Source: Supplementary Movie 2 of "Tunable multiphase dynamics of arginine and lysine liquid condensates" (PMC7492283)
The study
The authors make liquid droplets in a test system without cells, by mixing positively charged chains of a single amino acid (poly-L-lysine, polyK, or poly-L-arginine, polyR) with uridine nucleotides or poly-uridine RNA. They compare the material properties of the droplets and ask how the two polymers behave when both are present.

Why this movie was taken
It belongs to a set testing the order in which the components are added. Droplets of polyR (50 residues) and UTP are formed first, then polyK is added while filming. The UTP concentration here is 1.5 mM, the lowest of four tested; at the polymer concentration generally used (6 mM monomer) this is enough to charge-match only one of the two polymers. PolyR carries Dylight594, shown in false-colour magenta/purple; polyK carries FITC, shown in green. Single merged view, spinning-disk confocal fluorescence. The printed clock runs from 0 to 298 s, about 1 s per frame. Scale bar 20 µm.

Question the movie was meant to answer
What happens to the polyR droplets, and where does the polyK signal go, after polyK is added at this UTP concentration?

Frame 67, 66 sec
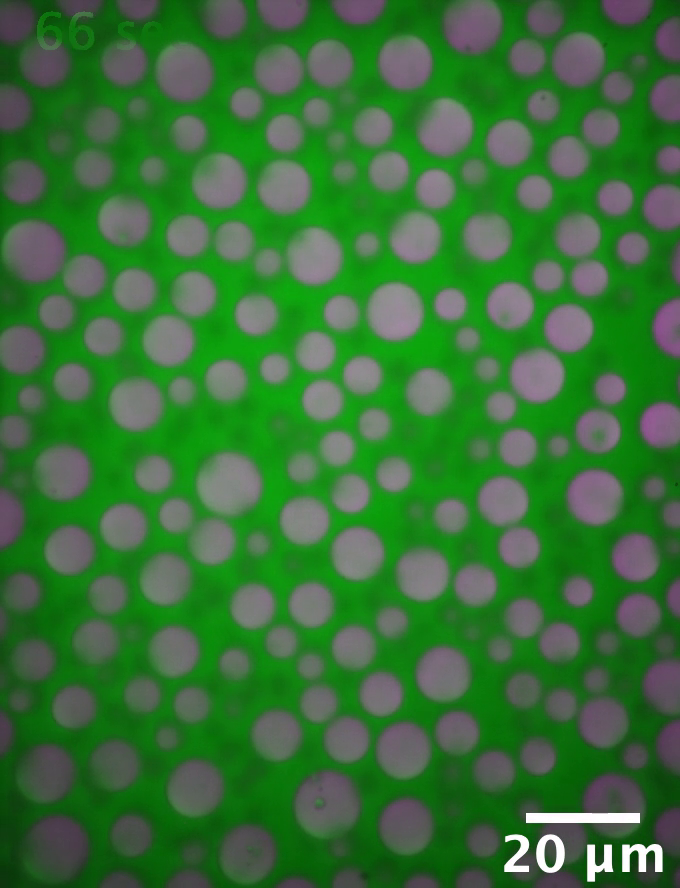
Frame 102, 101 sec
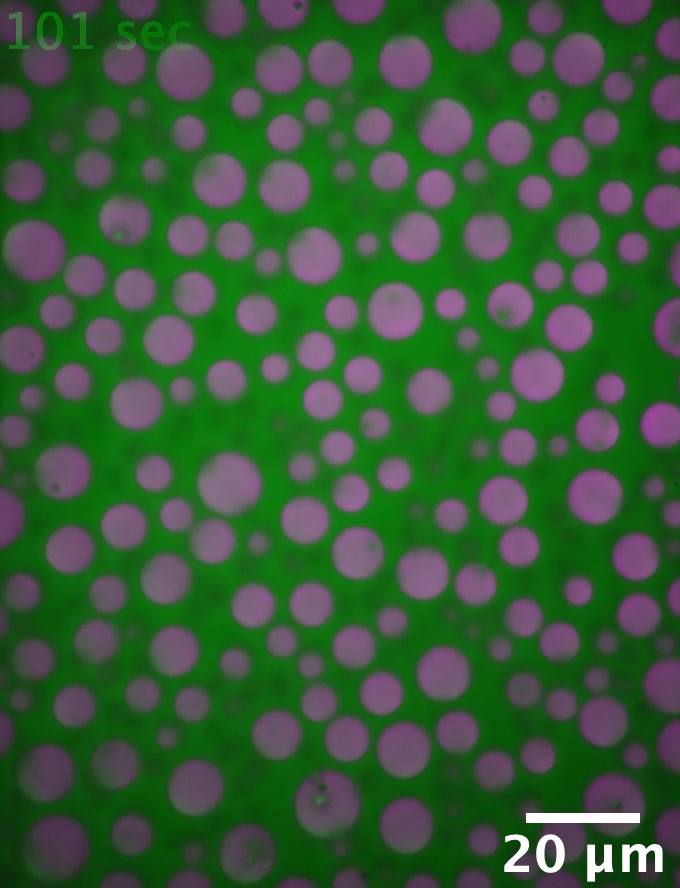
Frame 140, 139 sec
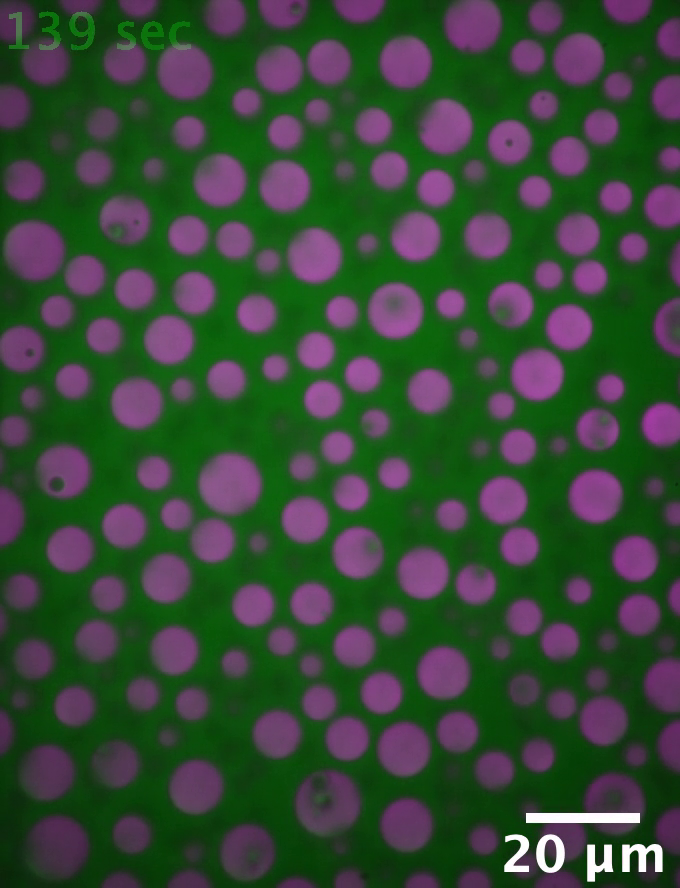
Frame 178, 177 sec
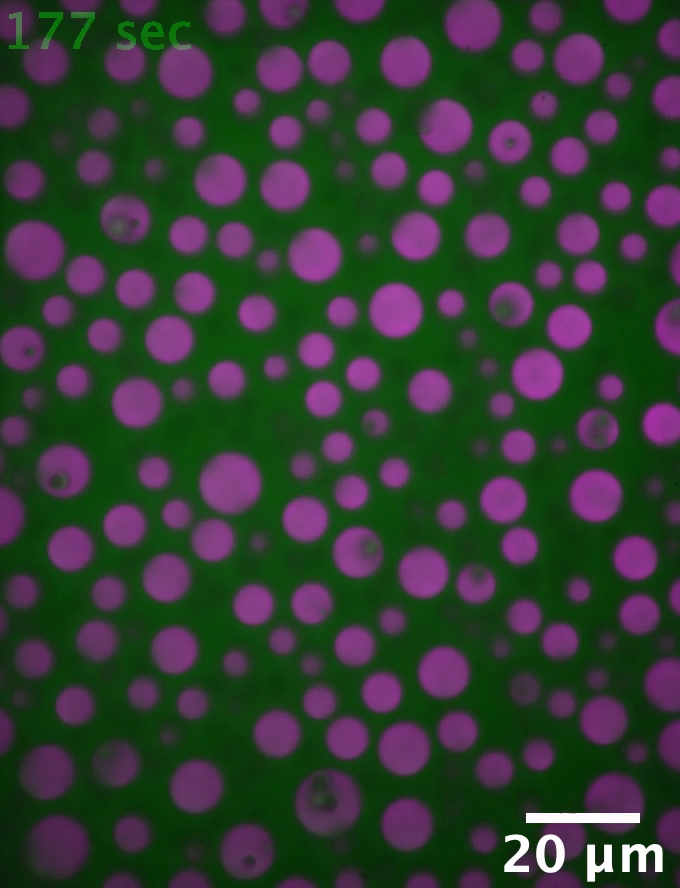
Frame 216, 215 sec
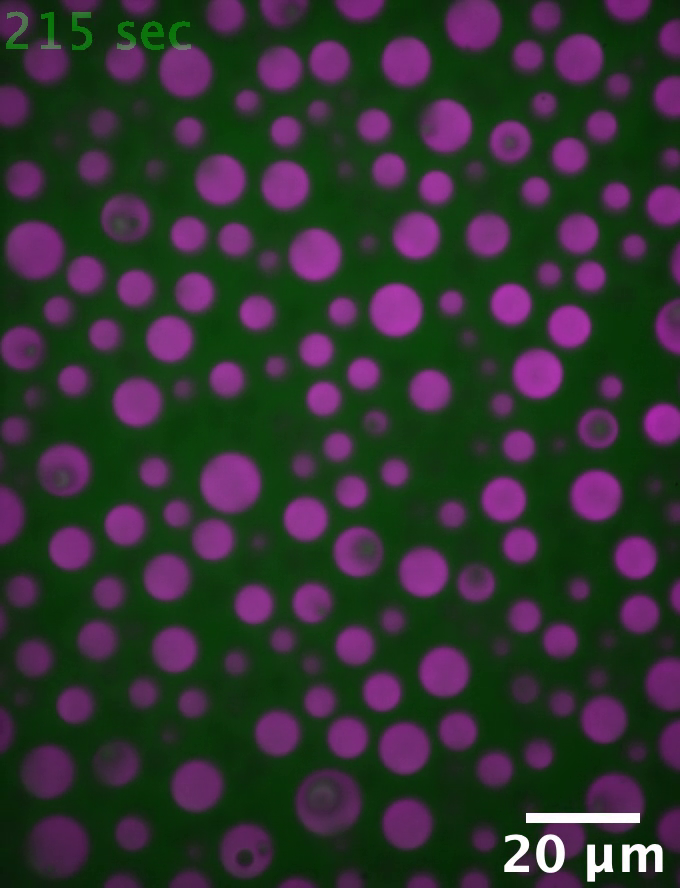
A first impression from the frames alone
Delayed vacuole cycle: polyR-poor pockets nucleate, grow, merge, then empty abruptly long after polyK has arrived. Seen: FITC-polyK peaks in the solution near 25 s, but pockets become obvious only at about 66 s, grow for roughly 100 s, and mostly empty between about 150 and 280 s. Emptied droplets become evenly filled with Dylight-polyR and narrower, by up to about a tenth of their diameter, within a few seconds. Known: vacuoles form when a condensate's composition is pushed across a phase boundary faster than the expelled phase can diffuse out. Inference: polyK's arrival is fast, so the slow step is probably inside the droplet, such as loss of UTP, ion or water redistribution, or slow polymer rearrangement. The background does not predict internal phase separation in a simple one-winner competition.

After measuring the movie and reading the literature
Merged droplets more often fill with bubbles
After polylysine is added, a minority of polyarginine droplets, including 9 of 13 that merged as it arrived but only 17 of 355 others, fill with polymer-poor pockets that can empty within about one second; why is untested.

What is missing comes first. No buffer-only addition, labelled UTP or 3D stack exists in these movies, and mergers without polylysine were not counted. The cause of the pockets is untested.

The pockets themselves are real. Polylysine reaches polyarginine/UTP droplets at frames 10-11. About 15 of some 158 droplets then show pockets poor in polyarginine; a detector finds none in frames 1-19. They grow over tens to more than a hundred seconds and then vanish abruptly: 12 steps in 10 droplets. Four of the 12 come with a 10-13% loss of diameter; most are smaller, and two show an apparent gain. In three of four droplets tested, the lost volume roughly matches the pocket; in F it does not.

The first reader's timing needs correcting. The earliest pocket is visible by frames 20-26, emptying starts at frame 90, and only 8 of 15 listed droplets end filled. 'Cycle' fits two of them, F and L. Gradual narrowing occurs in pocket-free droplets too.

Pockets recur in two of three other movies with this order of addition, at 3 and 4 mM UTP, and not in a sustained way at 15 mM. At 4 mM they form while droplets hardly shrink.

One association stands out. Of droplets that merged as polylysine arrived, 9 of 13 later held pockets, against 17 of 355 others, in the same direction in each of three movies and among large droplets. Merging is neither necessary, since 17 of 26 pocketed droplets showed none, nor sufficient, since 4 of 13 merged droplets stayed filled. I devised the test after noticing mergers in two of the movies, so it needs an independent repeat. Trapping of medium at the merger is inference. Some pockets start dark in both colours, which speaks against trapped polylysine solution and for fluid expelled inside the droplet; but the dense phase brightens only at 1.5 mM, not at 3 mM, where pockets also form. The first reader's internal slow step thus remains possible but unproven.

The paper mentions vacuoles with poly-uridine 'but not in UTP samples', for the reverse order. The figures I opened (Fig. 5, Fig. 6, Supplementary Fig. 5) do not show them for this order. The nearest paper I opened describes growing and popping vacuoles in enzyme-cut DNA droplets; a polylysine/DNA case driven by electric fields is known from its abstract. This is a new case of a known kind, with a merger association worth testing.

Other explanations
1. Internal quench: polyK draws off UTP or shifts ions and the dense phase expels water inside (the first reader's inference). For: unmerged droplets become hollow; no sustained pockets at 15 mM; 1.5 mM red intensity rises 14% after frame 67 in hand-chosen controls. Against: no rise at 3 mM (0.93) and only 1.04 at 4 mM, both with pockets; does not predict the merger bias; earliest pockets come 10-15 s after polyK. UTP untested. About 0.3 alone, 0.5 as a contributor.

2. Osmotic pumping by polyK held in the pocket. For: F (82 vs 80, 59 vs 52) and H (90 vs 79, 61 vs 57) are greener than outside late. Against: E at 150 (65 vs 81), B at 140 (63 vs 83) and L at 200 (38 vs 50) are less green than outside; illumination gradient and lensing confound all of these. About 0.25.

3. Mechanical mixing or dilution by the addition. No mock addition is available, so not excluded. Against: 15 mM had an addition too, without sustained pockets, but it also has a different phase and heavy wetting and merging. About 0.2.

4. Light or ageing. Against: about 221 droplets at 15 mM imaged 66-80 s before polyK showed at most one pre-existing candidate. Excitation of FITC-polyK is uncontrolled, and one movie at another UTP level is a weak control. About 0.07.

5. Dents or overlapping droplets. Against: abrupt emptying and volume match in 3 of 4. For: F mismatch, B and C show no contraction; shaded droplets P, J, G, O could be overlaps. About 0.04 for the whole set.

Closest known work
Nearest opened: PMC10275875 (passages). DNA nanostar droplets cut by enzymes show growth and popping of vacuoles in larger droplets, repeated, while all droplets shrink; growth attributed to osmotic pressure of trapped fragments. Same: size bias, venting, repeats, background shrinkage. Differs: enzyme-driven, tens of minutes, no merger link in the passages read. Left as new: the same behaviour after adding a competing polycation to polyR/UTP, and its association with mergers.

Source PMC7492283 (opened): vacuoles in pU10/pU50, stated absent in UTP for the reverse order.

PMC4756681 (abstract only): polylysine/DNA coacervates in an electric field show repetitive vacuolarization and ejection. Differs: electric drive. This is close enough that growth-and-venting in polylysine-type coacervates is known.

PMC8894376 (abstract only): RNA makes prion/synuclein coacervates hollow; no burst cycle in the abstract.

PMC11733949 (abstract only): destabilised condensates swell or shrink.

PMC12232295 (abstract only): same UTP/polylysine/oligoarginine mixture, wetting only in the abstract.

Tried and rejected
Per-droplet depth threshold for onset: already passed at frame 18 from edge shading; not used. Black-hat map: swamped by inter-droplet gaps. Green intensity as a test of polyK trapping: mixed sign between droplets and confounded by lensing; not used as evidence. First drift-based radius estimate (-22%) kept 65 of 113 droplets; replaced by hand-chosen controls (-15%), while an automatic tracker gave about -23% from frame 46, so the exact narrowing is uncertain. Constant loss of squared diameter held in hand controls but not across automatic size classes (470, 630, 705 px^2); no dissolution law claimed.

